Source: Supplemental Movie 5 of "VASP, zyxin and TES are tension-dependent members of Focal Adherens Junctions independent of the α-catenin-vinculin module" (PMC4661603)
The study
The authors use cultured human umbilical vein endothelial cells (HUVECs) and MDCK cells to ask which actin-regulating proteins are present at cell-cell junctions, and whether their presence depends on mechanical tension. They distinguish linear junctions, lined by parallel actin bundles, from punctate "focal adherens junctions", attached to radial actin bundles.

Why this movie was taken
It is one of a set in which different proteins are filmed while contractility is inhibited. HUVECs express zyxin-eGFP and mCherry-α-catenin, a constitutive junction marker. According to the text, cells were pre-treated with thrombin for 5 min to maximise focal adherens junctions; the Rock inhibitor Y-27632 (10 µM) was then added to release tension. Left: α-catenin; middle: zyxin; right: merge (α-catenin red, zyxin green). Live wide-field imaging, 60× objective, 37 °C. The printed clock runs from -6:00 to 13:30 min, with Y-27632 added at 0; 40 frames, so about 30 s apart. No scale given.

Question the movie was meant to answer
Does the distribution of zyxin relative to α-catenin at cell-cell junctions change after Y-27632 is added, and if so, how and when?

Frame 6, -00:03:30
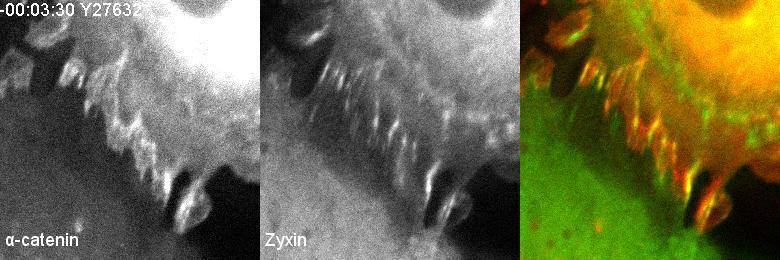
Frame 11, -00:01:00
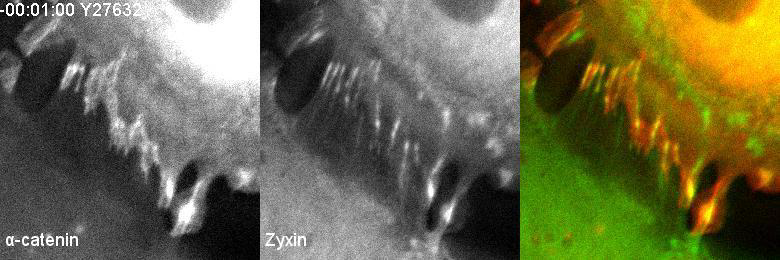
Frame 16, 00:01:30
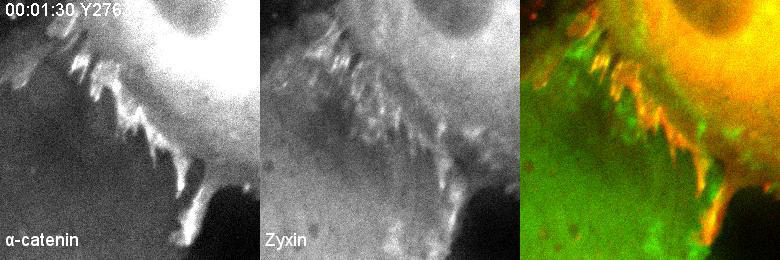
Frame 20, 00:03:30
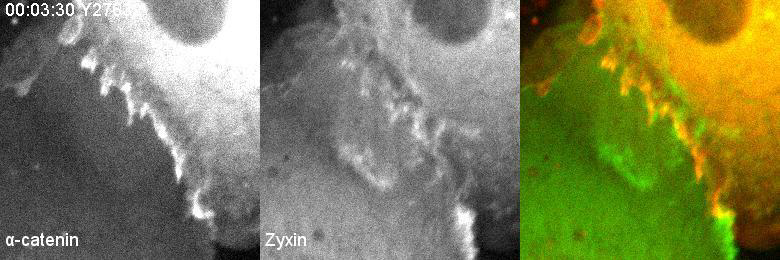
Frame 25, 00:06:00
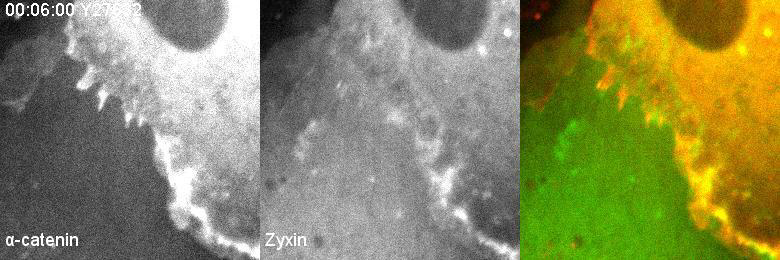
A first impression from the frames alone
The nucleus jumps toward the junction while the fingers move toward the nucleus: two-ended recoil. Before the drug only the rim of the upper cell's nucleus is in view. Between -0:30 and about 1:00 the nucleus moves clearly toward the junction, and it stays there. Over the same period the far fingers shift the opposite way, toward the upper cell, so stage drift cannot explain both. The strip between nucleus and junction therefore shortens as tension is released. This suggests it had been stretched, with the lower cell pulling on the fingers and the upper cell's own actomyosin holding the nucleus back. The notes do not describe it, and it could be a label-free internal timer of tension release. A change in nuclear shape or focus when medium is added is a rival explanation.

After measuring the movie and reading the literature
Nuclear jump is mainly a shifted camera field
In this one cell the nucleus seems to jump as the drug goes in because the whole picture shifts by about 12 pixels; after correcting for that, the nucleus only keeps creeping, perhaps slightly faster, while the cell-cell fingers clearly recoil.

The missing tests come first: there is no vehicle addition, z-stack or nuclear label, and only two Y-27632 movies, this one and the vinculin one, have a nucleus that can be tracked. The result concerns one cell.

The reader saw the upper nucleus jump toward the junction as Y-27632 went in while the fingers retracted the other way, and read this as a stretched strip recoiling from both ends. The jump is in the pixels: the nuclear edge drops 12.6 px between frames 12 and 13. But it is shared. Three of three focal adhesions drop 10-13 px in that interval, lamella streaks 14 px and the fingers themselves 7-11 px. The argument that opposite motion rules out stage drift fails, because the whole field shifts first and the downward-moving fingers retract mainly in the frames after. The best adhesion stays within 1 px before the jump and 3 px for nine frames afterwards, so it is a usable fiducial.

Net of the field, the nucleus was already creeping toward the junction before the drug. The fitted step matches the adhesion shift on central columns and along the finger axis; on the left flank it exceeds it by up to 1-2 px. Whether the creep speeds up is less clear than I first stated. Central columns show little change (-0.14 to +0.45 px per frame), but along the finger axis the fits give +0.36 to +0.82 and on the left flank up to +1.10. The curved edge and the uncorrected sideways shift could produce this, or the nucleus may respond mildly; these data cannot decide. Edge sharpness does not suggest refocusing.

The junction end of the recoil is real: 3 of 3 finger groups move 21-29 px vertically against the adhesions by frame 17, while the nucleus moves 5.7 px, about 3.8 of it expected from its prior creep.

Field jumps at treatment occur in 4 of 5 other movies opened, not in VASP with thrombin. In the vinculin movie, nucleus, adhesions and fingers jump together and the nucleus does not then move toward the fingers. That pipetting caused the jumps is inference.

The source paper plots junctional protein loss (Fig 4); its Methods list no lateral registration, and I found no nuclear displacement described. The nearest paper opened, PMC2845098, already shows that Y-27632 removes stress-fibre-linked junctions in HUVECs. Nothing new is established; the movies need registration to adhesions before displacement at drug addition is interpreted.

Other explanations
1. Two-ended elastic recoil as the reader described (sudden nuclear jump): about 4%. For: nucleus-finger distance shortens; possible mild acceleration. Against: the sudden part is shared by the fiducials, and fingers supply most of the shortening (21-29 px by frame 17 against 5.7 px of nuclear travel from frames 12 to 17, of which about 3.8 is expected from prior creep).
2. Mild acceleration of nuclear creep after the drug, on top of the field shift: about 20%. For: finger-axis slope change +0.36 to +0.82 px/frame, left flank up to +1.10. Against: central columns mostly near zero; later slope (frames 21-40) 1.0 px/frame, no faster than frames 1-12 overall; the nucleus entering the field changes which part of the edge is sampled.
3. Focus or nuclear-shape change as the main cause: about 2%. Against: edge width unchanged, other structures shift equally. A shape change could still underlie the left-flank result.
4. Drug-induced FA sliding mimicking a field shift: under 2%. Against: one-frame move in company with everything else, then near-static.

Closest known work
Nearest opened: PMC2845098 (keyword passages): in TNF-stimulated HUVECs Y-27632 reduces stress-fibre-linked discontinuous junctions. Same: tension-dependent fingers. Differs: fixed-cell drug data, no nuclear tracking in those passages.
PMC4661603 (source, opened): same movie, protein intensity only.
PMC4947187 (keyword passages): HUVEC alpha-catenin live movie with Y-27632; about pacsin2, no nuclear displacement in those passages.
PMC10059686 (keyword passages): nuclear SUN1, contractility and junctions in HUVECs; fixed cells.
PMC3972233 (listing only, not opened): actomyosin and nuclear motility in glioma cells.
Left as new: nothing established; the possible nuclear speed-up is untested.

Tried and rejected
Focus change (edge width). Splice or repeat: frame difference peaks only at 12->13, no repeats. Debris as main fiducial (wanders). Lower-cell vesicles as fiducials (weak matches, printed label in the box, recoiling cytoplasm). My first claim of no velocity change: kept only for central columns, withdrawn for the finger axis and left flank. VASP and TES Y-27632 movies for nuclear motion: no trackable nucleus in sampled frames. Vinculin nucleus, frames 67-74: (-7,-5) against FAs (-8,-8), so net (+1,+3), not toward the fingers, though geometry differs and the match scores are 0.76-0.77.

